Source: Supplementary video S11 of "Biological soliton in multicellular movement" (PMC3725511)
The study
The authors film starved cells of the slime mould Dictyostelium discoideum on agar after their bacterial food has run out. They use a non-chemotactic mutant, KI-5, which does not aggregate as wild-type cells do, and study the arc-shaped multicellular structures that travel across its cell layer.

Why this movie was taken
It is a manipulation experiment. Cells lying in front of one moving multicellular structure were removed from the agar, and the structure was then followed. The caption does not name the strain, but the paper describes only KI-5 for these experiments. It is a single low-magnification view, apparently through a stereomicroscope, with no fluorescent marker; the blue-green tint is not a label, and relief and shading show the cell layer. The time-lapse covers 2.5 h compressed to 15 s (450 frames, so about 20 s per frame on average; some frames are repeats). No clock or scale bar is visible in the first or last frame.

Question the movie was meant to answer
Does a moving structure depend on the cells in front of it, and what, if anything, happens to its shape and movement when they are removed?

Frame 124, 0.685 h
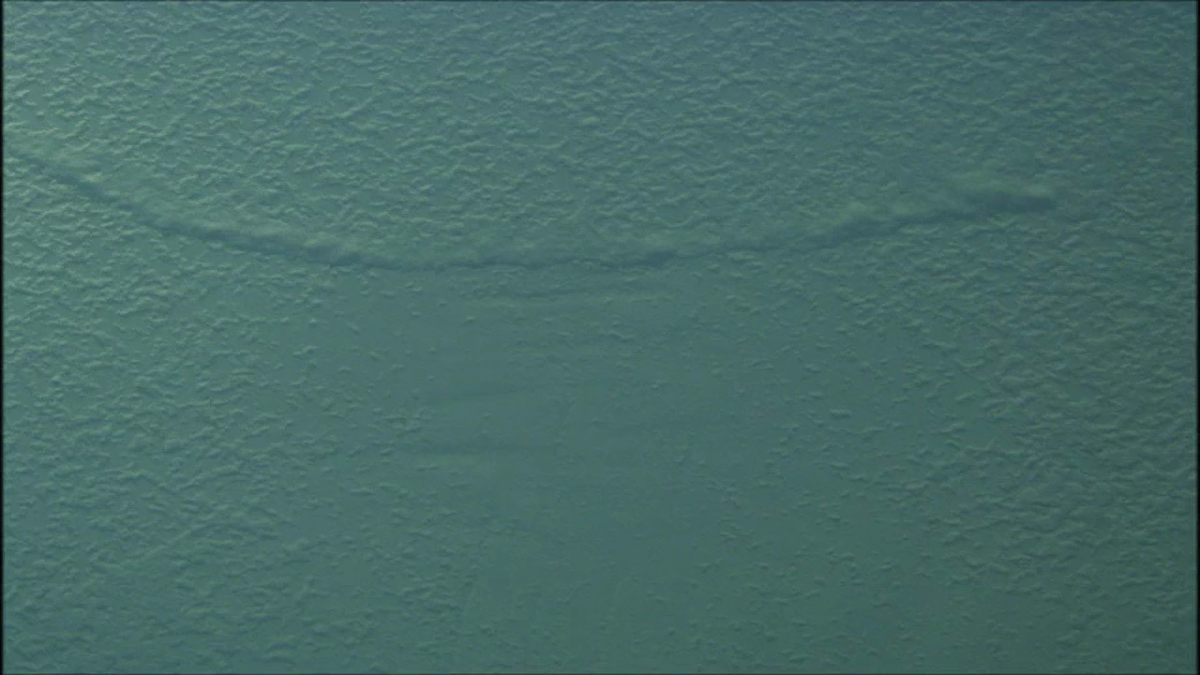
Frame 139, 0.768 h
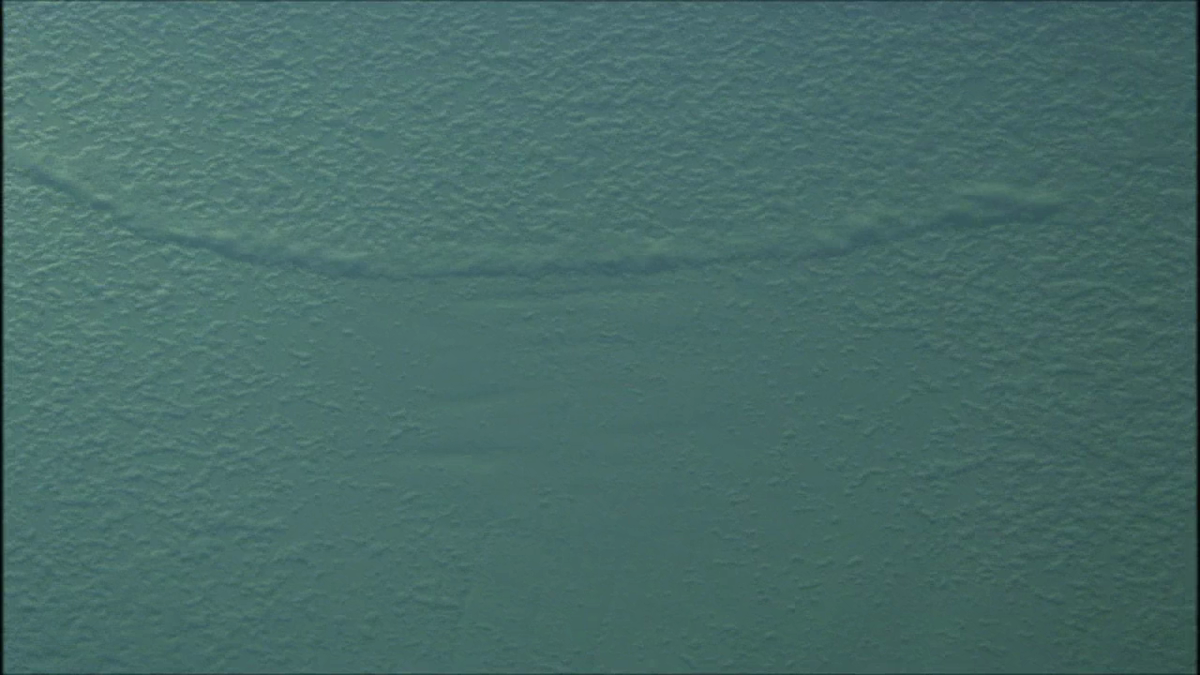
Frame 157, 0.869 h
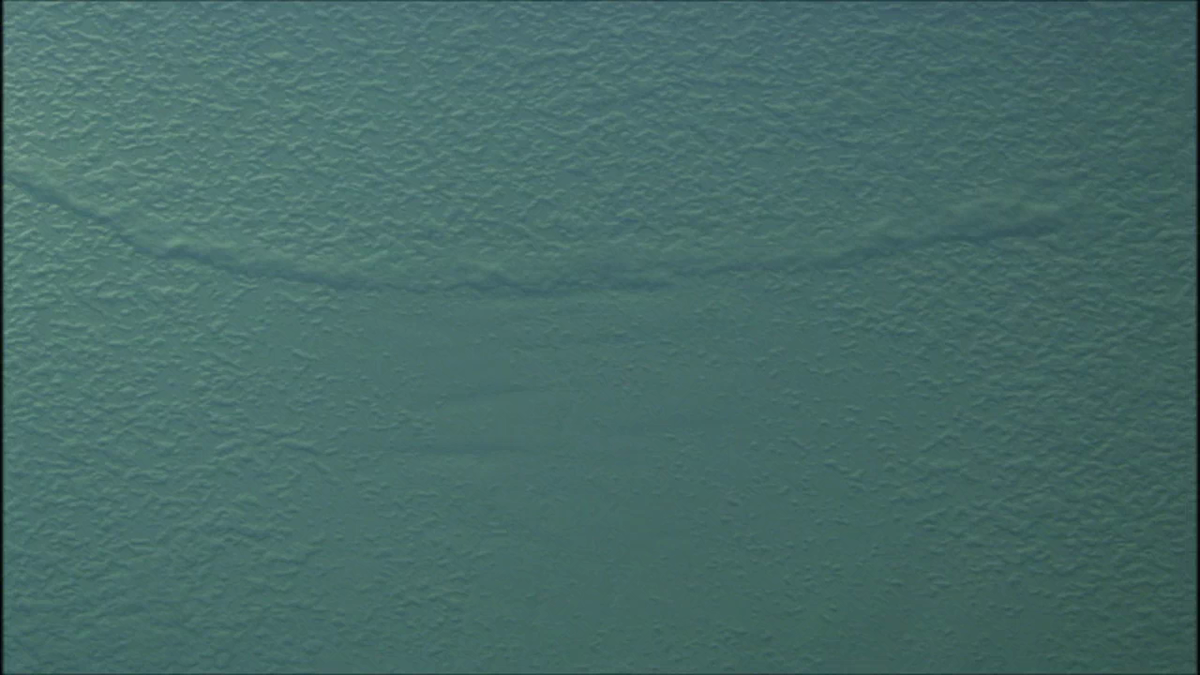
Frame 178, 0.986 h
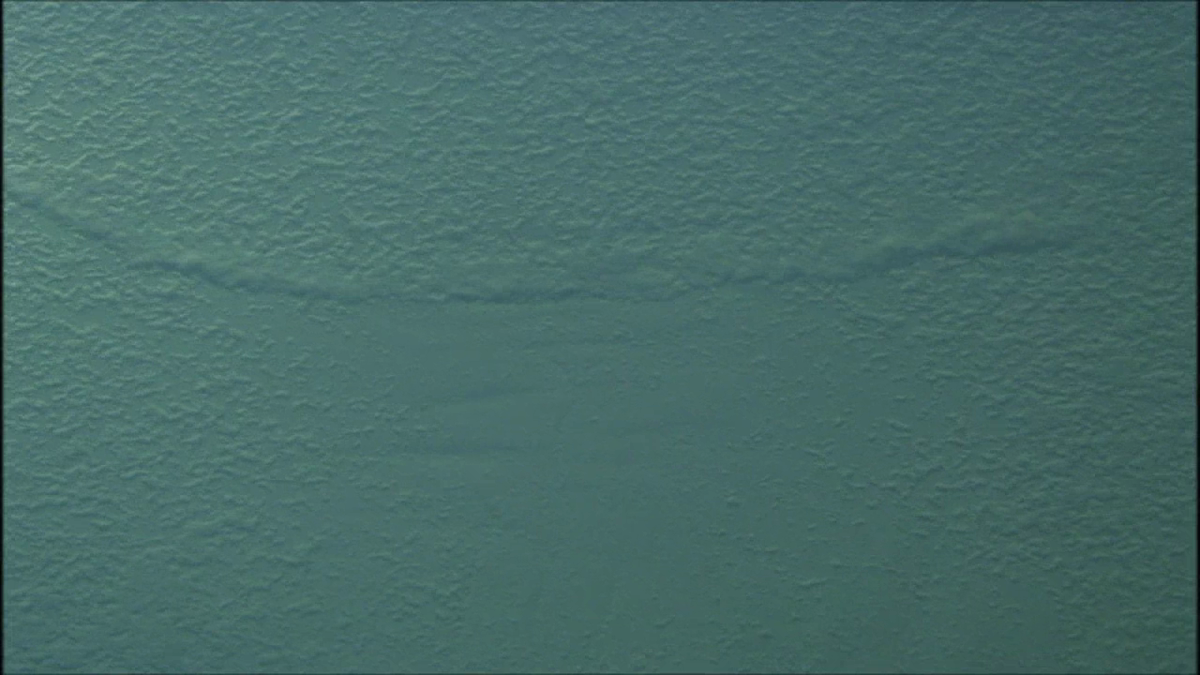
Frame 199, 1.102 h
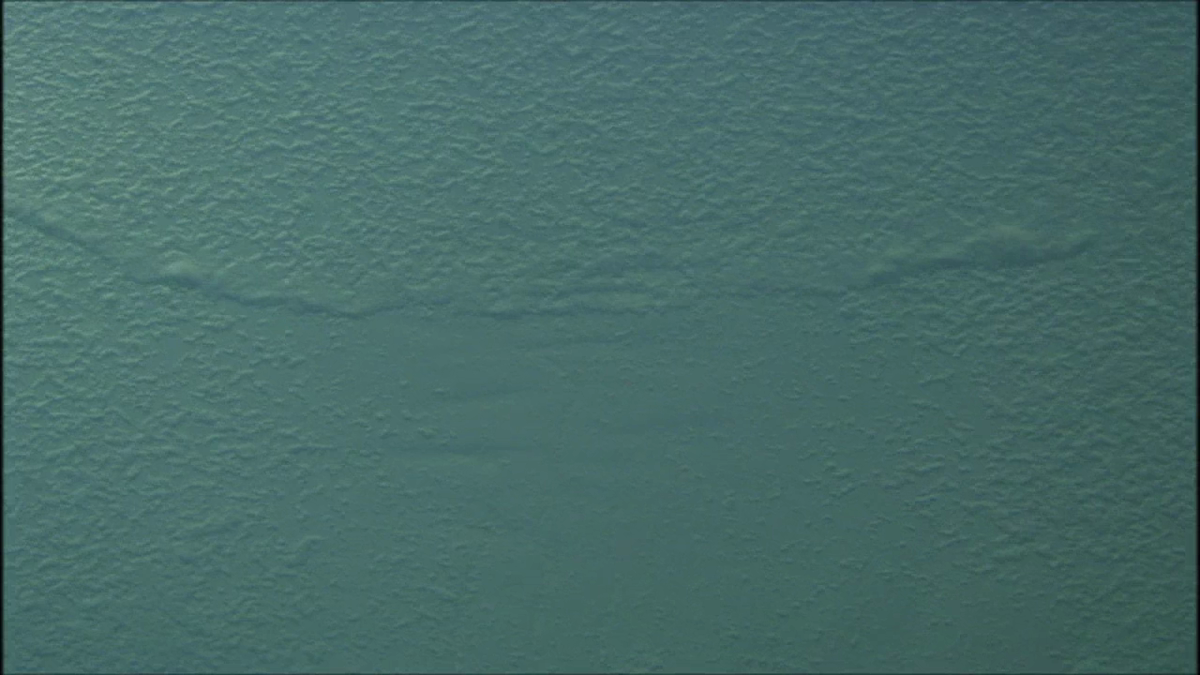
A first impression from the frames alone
The band loses height and cohesion before it loses speed. Seen: the middle's ridge sinks, segments and frays between about 0.69 and 1.24 h, yet it keeps pace with the flanks for most of that time. Only afterwards does it lag. Inference: piling depends on cells taken up in front, whereas forward movement comes from polarity already present in the band's cells and continues until they separate. The stored pile could act as a reserve that sets how wide a gap a band can cross. A wave of recruitment alone would be expected to stop soon after recruits run out, so the delay is informative about turnover.

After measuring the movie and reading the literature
Starved of recruits, band flattens before it slows
In one movie, after the cells in front of a travelling slime-mould band were scraped away, all six measured stretches of its middle flattened while still moving at about nine tenths of their speed or more, and slowed further only later.

No second removal, no gaps of other widths and no labelled cells in the gap experiment exist, so the cause cannot be tested here; what follows is one band in one movie.

The movie follows an arc-shaped band of non-chemotactic cells after cells before its middle were scraped away. The first reader said the middle loses height and cohesion before speed. The measurements agree, with the correction that speed is mostly, not wholly, kept.

Recording faults do not explain it: duplicates are evenly spaced and drift is under 2 px. Kymographs show the ridge running straight while its contrast fades. Measured column by column, so that a wavy edge cannot mimic flattening, relief in six middle strips is half gone by 0.72 h, about 22% in frames 160-210 and at background after 210. In frames 110-210 all six strips still move at 0.87 or more of their early speed. All six are slower in frames 210-310, though only three clearly. A separate edge tracker finds a later break in five of six strips, always after half-relief; the pooled delay is about an hour with wide limits. The right flank, with cells ahead, keeps its relief. Cells 130 px behind show no net motion.

Several results cut the other way. Middle speed falls in small steps from the start, so a sharp change is not shown. Flank speed also drifts to 0.93, and two erratic right-flank strips were left out of that pool. The gap's left margins were too noisy to exclude spreading there. In S4, after a collision, relief and speed are both lower, so the separation is not general.

The biology is mostly ordinary for this system. The source paper says removal thins the band until it disappears, that as many cells enter as leave, and that size does not set speed. Hayakawa and colleagues showed speed independent of width and bands outrunning their own cells. A band is then a stock with turnover: cut the inflow and height drains first, while aligned cells keep walking. That alignment drives the remaining advance is inference. The pile as a reserve is not supported: taller strips did not last longer (rho -0.18), and strips with more cells ahead tended to (rho 0.55, p=0.08). Leftover cells as sparse recruits remain a live alternative.

What is left as new is the order and delay within one band, visible but unmeasured in Fig 3c. The likeness of 0.77 to the published 0.76 cell-to-band speed ratio is only a lead. Gaps of several widths with sparse labelled cells would decide.

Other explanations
1. Cell sheet spreading into empty agar. Against: texture at the edge is directed (1.6-2.0 px/min), cells behind are not, and the right gap margins barely advance. For: a sheet edge remains after the ridge is gone, and the left margins are too noisy to serve as a control. About 10% for 0.7-1.5 h; likely for the last part.
2. Relief reaches the detection floor first. Against: at 50% and 22% relief is above floor while speed is about 93%. About 5%.
3. Leftover cells as sparse recruits keep the front moving. For: the gap is never empty, and over 18 strips retained relief follows cells ahead (rho 0.60, p=0.009, neighbours not independent, ridge tracking at x1080 poor). Against: the barest strips (x380, x440) still move at 2.0-2.15 px/min in frames 160-210. Not excluded; about 30%, overlapping the main account.
4. Edge waviness smearing strip averages. Rejected as main cause by the per-column measure.
5. Intact flanks carry the middle along. Not testable here.

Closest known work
Nearest: PMC7213982 (opened; Hayakawa et al. 2020). Same: KI bands, speed independent of width (10 bands), turnover, band 0.5 against cells 0.38 um/s. Different: it compares intact bands; no removal experiment in the passages I read.
PMC3725511 (source, opened): reports thinning and disappearance in this movie, but not the timing of speed.
PMC13710842 (opened, passages): KI bands fed by a cell source, almost constant speed; does not remove cells ahead in the passages read.
PMC6203710 and PMC12130873: search abstracts only.
Left as new: only the measured order and delay within one band after removal.

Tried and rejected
Viterbi ridge tracker jumped to trailing texture when the ridge faded and gave false stalls; replaced by local line fits, an edge-of-cover tracker (unreliable before frame ~100-150) and texture correlation. Strip-averaged relief replaced by per-column relief. Reserve idea tested, no support. Sharp speed step: not established. Match to published 0.76: kept only as a lead. Texture speeds after frame 310 not used because several strips have correlations near 0.1 or below.

